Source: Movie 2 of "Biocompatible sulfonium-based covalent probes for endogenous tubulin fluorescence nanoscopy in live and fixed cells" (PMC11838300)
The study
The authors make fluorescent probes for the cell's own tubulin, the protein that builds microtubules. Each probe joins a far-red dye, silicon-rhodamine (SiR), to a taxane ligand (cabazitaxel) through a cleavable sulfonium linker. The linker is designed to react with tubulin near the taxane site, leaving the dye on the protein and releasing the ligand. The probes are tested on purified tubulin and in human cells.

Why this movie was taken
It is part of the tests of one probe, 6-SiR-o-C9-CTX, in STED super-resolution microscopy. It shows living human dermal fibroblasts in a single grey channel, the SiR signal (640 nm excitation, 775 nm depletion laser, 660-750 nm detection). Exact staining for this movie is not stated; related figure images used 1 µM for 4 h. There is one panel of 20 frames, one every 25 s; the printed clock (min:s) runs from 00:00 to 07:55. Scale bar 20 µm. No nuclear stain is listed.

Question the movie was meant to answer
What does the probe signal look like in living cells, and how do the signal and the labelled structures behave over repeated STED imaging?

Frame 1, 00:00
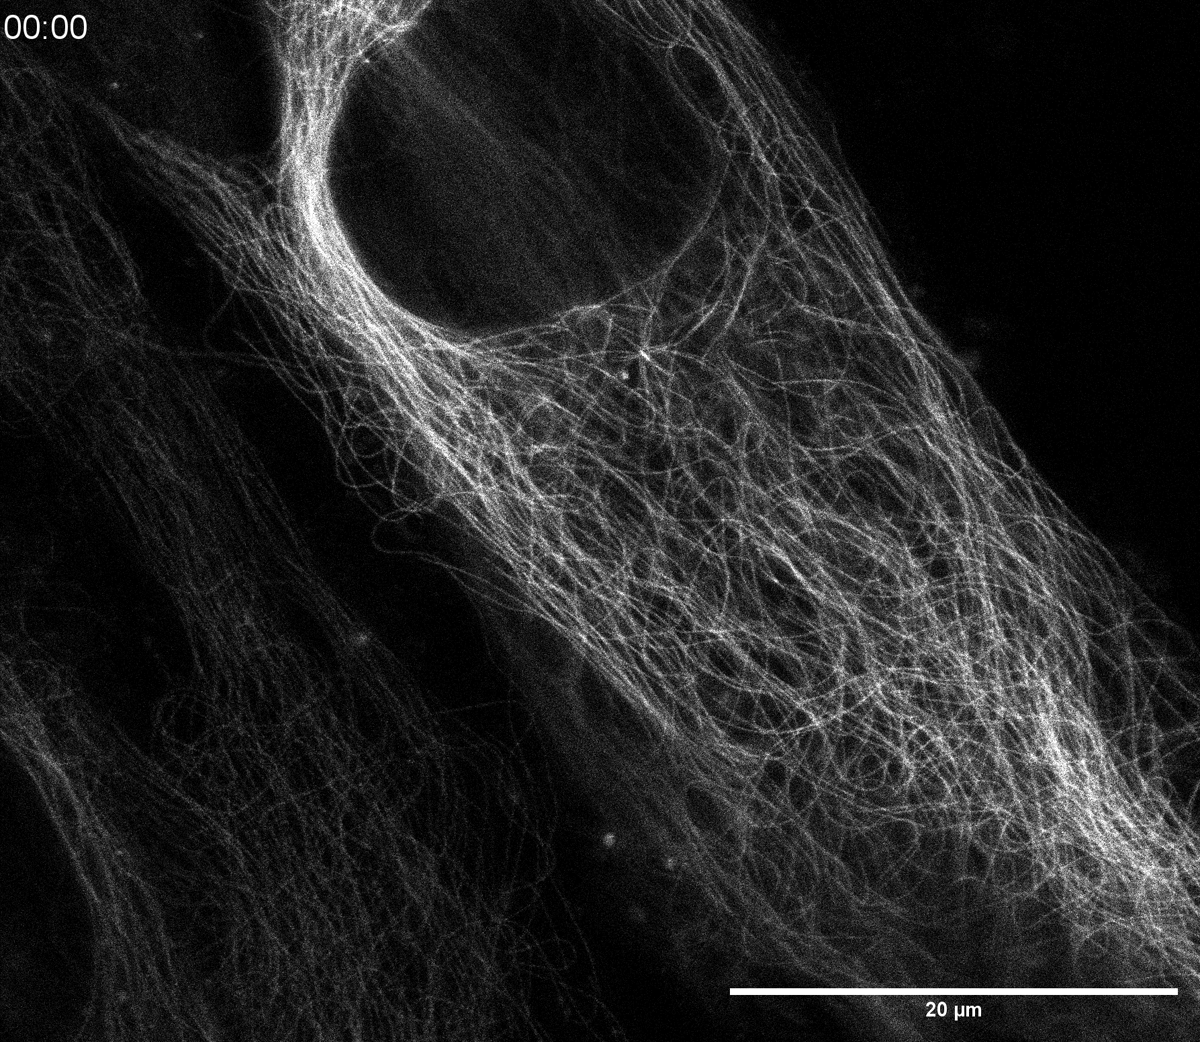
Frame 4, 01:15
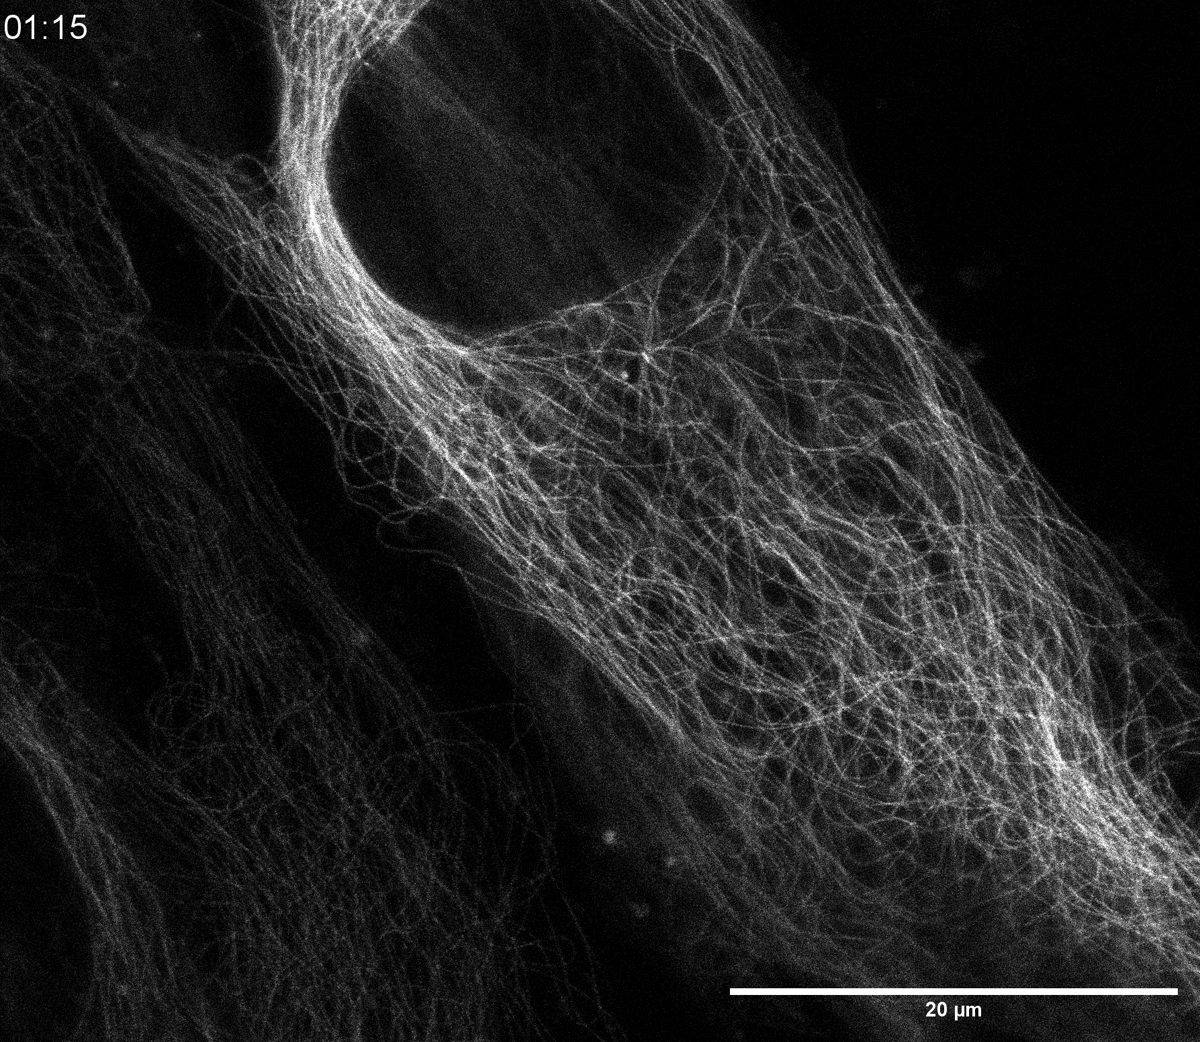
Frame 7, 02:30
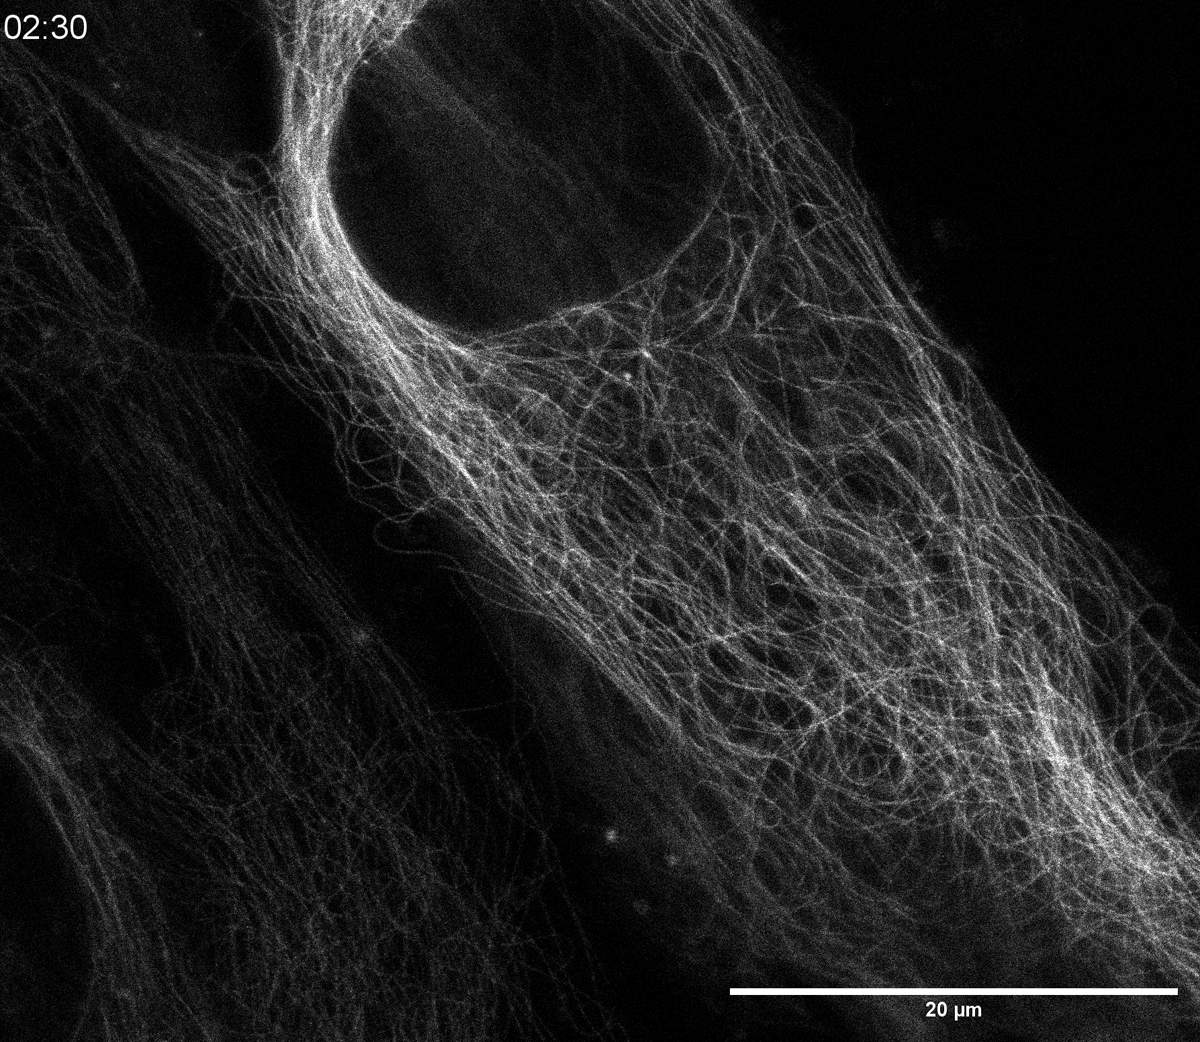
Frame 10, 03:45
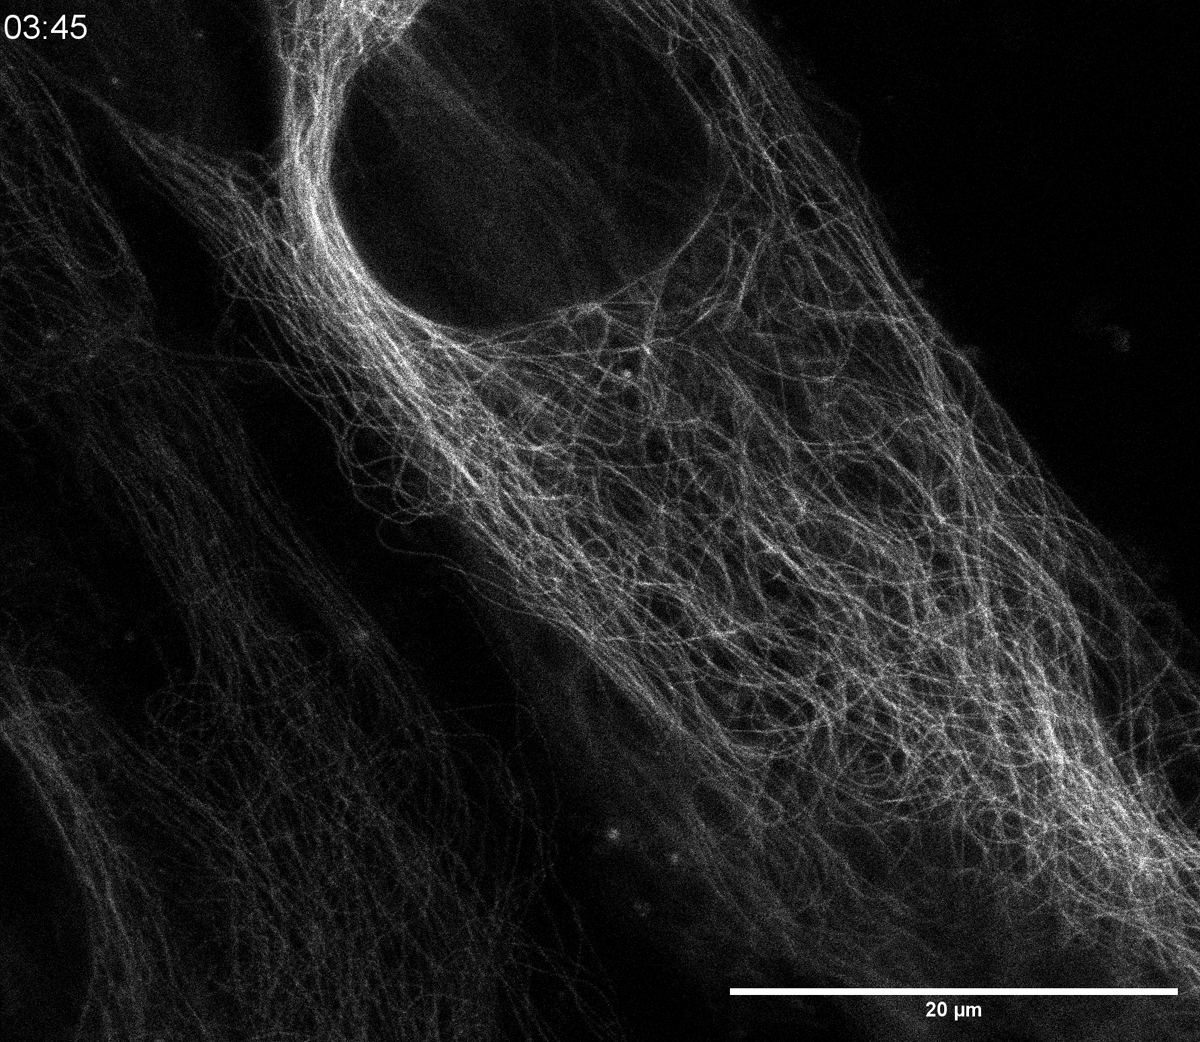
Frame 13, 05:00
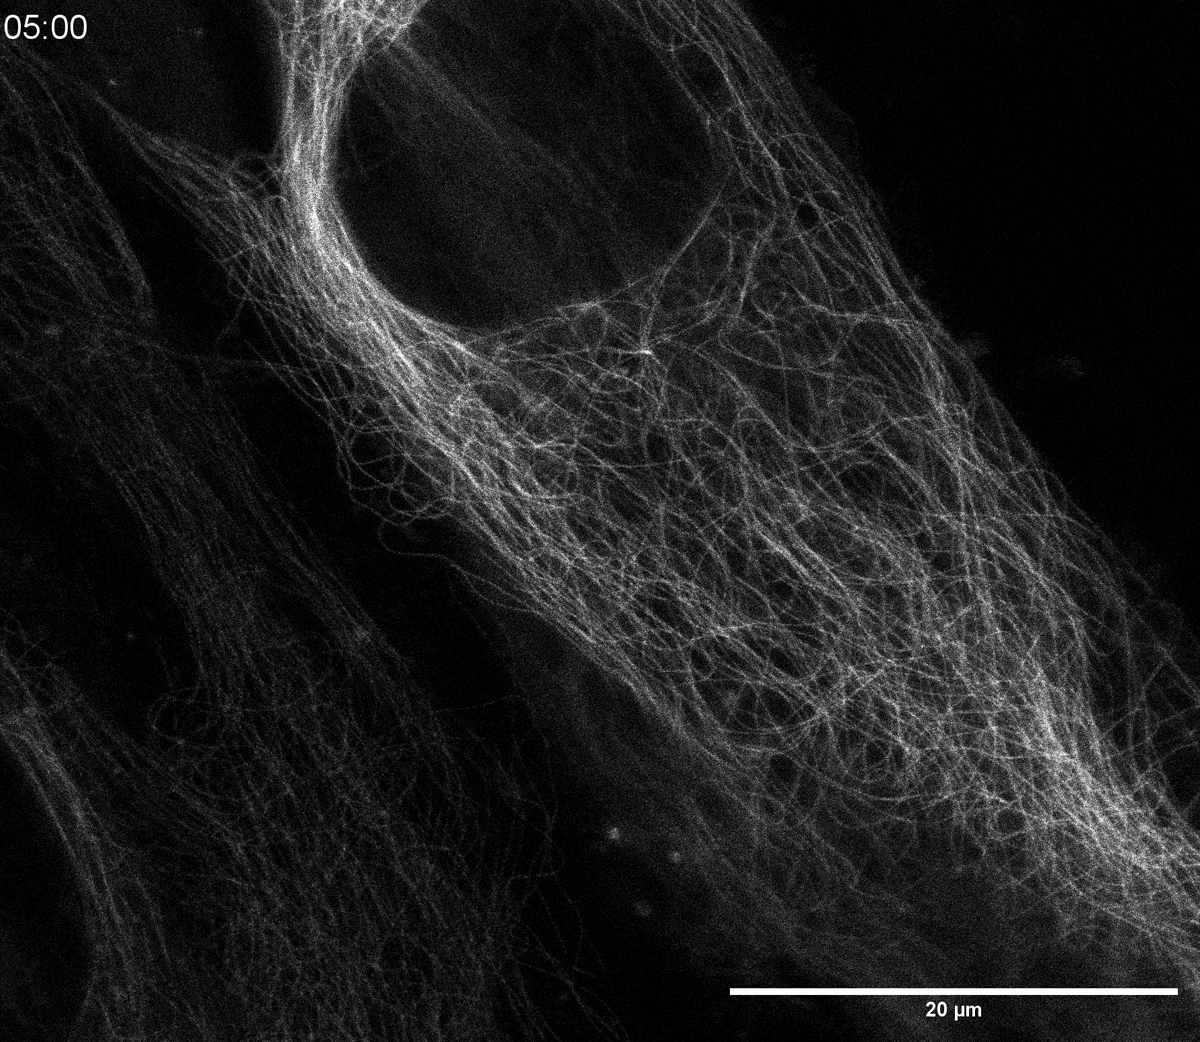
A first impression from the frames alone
Microtubule loops have very unequal lifetimes, and two coil sites last through the movie. Seen: one ring at the margin is distinct for less than a minute (about 06:15), and another lasts more than three minutes before opening to an arch. The coil at the tangle's edge keeps its outline, and the deep coil keeps its site while its strands change. The deep coil looks like nested arcs around one centre rather than a single bent filament, and the edge coil encloses dark rounded pockets. Established: microtubules are stiff, so a closed loop stores elastic energy and should spring open unless held. In epithelial cells, pinning points typically last under a minute (PMC4790857). Inference: several filaments may wrap an unlabelled organelle, or crosslinks or taxane-softened lattice may lock the curvature. Strands changing at a fixed site favours an object or cage over one trapped filament. No such coil cage is described in the background.

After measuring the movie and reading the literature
Microtubule loops: brief rings, lasting gaps
In one living skin cell, one ring of bent microtubule vanished within 100 seconds and another opened after about 200 seconds, while two coil sites kept their place for most or all of nearly eight minutes; but 12 to 27% of all gaps in this mesh last as long, so the two sites are not clearly special.

What cannot be tested comes first: there is no organelle channel, no depth information, no unstained cell and no second time-lapse (the other movie is a protein model). Any cause is therefore inference, and everything below concerns one cell, two margin rings and two coil sites.

The first reader's description holds. At the thin margin one ring about 1.8 µm across is clear at 06:15, smaller in the next two frames and absent at 05:50 and 07:30, so it lived less than 100 s. A second, where a bent filament crosses a straight one, closes at 02:30, stays closed by eye until about 05:50, then opens to an arch; a circle fit supports this but also responds to neighbouring filaments. In the tangle, nested arcs surround one centre while strands change, and the edge coil keeps two dark pockets. The deep coil's own central pocket is tracked only from frame 4, its neighbour throughout. Bleaching (23%) and a 0.5 µm drift do not explain this.

Are the two sites exceptional? Evidence is mixed. Of the gaps present in frame 1, 65 of 243, 42 of 170 or 7 of 57, at rising thresholds, last essentially the whole movie, so lasting gaps are a general feature of this mesh. Against that, two of four named pockets are at the 94th-95th percentile of contrast, and both coils score near the 90th-95th percentile for ring shape among random sites, although sites picked by eye should rank high. Strands at the deep coil change somewhat faster than the tangle's median at long lags (10th percentile at 300 s, 20th at 475 s) and at the usual rate at 25 s; the edge coil is ordinary. That speaks against locked filaments at the deep coil; it fits both an object being wrapped and a crowded mesh whose gaps outlast its strands.

The contrast of lifetimes also compares unlike things: a margin ring is a filament outline, a coil is a place many filaments pass. Overlap at different depths remains possible there.

The source paper uses the movie only for photostability. Its Figure 5A shows two isolated tight loops in a live stained fibroblast, undiscussed. The nearest known result, PMC4790857, describes transient pinning and release of bends in epithelial cells, with pinning typically under a minute; a 200 s loop does not contradict it.

I judge the observation confirmed for these examples, the organelle cage or locked lattice unproven, and the whole a small descriptive case of known microtubule bending.

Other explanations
1) Filaments wrapping an unlabelled organelle. For: dark pockets around 1 µm, 2 of 4 with 94-95th percentile contrast, ring scores near the top decile, strands change while the site stays. Against: many gaps elsewhere last as long; the deep centre is crossed by strands in frames 2, 3 and 5 and its own pocket is not tracked before frame 4. No organelle channel: untested. About 20%.
2) Crosslinks or taxane-softened lattice lock the curvature. For: cells stained with a cabazitaxel probe. Against: deep strands turn over no slower than the tangle (46th to 10th percentile of correlation), and 2 of 2 margin rings open or vanish. The edge coil, with ordinary turnover, does not exclude it; no unstained control. About 10%.
3) Chance overlap at different depths, or scan/noise artefact. For: single plane, dense mesh, 25 s sampling. Against: the margin rings are continuous outlines in sparse areas, and Fig. 5A shows isolated loops. About 10%, almost all of it for the coils, where it cannot be excluded and merges with the best explanation.

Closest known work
Nearest: PMC4790857 (opened), LLC-PK1 cells with GFP-tubulin; bends form as dynein-driven segments push toward transient pinning points, typically <1 min, and relax on release. Same: transient bends that open. Different: epithelial cells, no taxane, oxbow bends rather than rings, no coil sites; its lifetime is of pinning points, so a 200 s loop does not contradict it. Left as new: only a description of 2 rings and 2 lasting coil sites in one probe-stained fibroblast.
PMC11697242 (opened): fixed mouse fibroblasts, curvature largely independent of vimentin and actin; static.
PMC8665533 (opened): low-dose colcemid raises curvature in HeLa; other drug and cell.
PMC8609524 (opened): related taxane probe in fibroblasts; growth and shrinkage over 4 min; no loops in the passages read.
PMC12701065 (opened): published version of the source.
PMC4379470 (not opened, abstract): in vitro teardrop patterns.
Odde 1999 on bending and breaking in living fibroblasts: seen only as a reference, not read.

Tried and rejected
First ring detector failed on a software argument. The loose ring threshold flagged about 300 rings per frame against about 200 in the null, and 234 of 500 random sites counted as ringed in every frame, so it cannot give lifetimes. The first pocket tracker missed all four visible pockets and was replaced by one that finds them. The longest automatic 'ring' (1146,739) is a mesh of crossing filaments, so automatic lifetimes are not reported as loop lifetimes. Circle fit cannot date the margin ring alone. My earlier wording of <75 s for the short ring was too tight: the frames bound it at <100 s. Searches for cages round organelles and for closed loops in cells gave nothing closer.

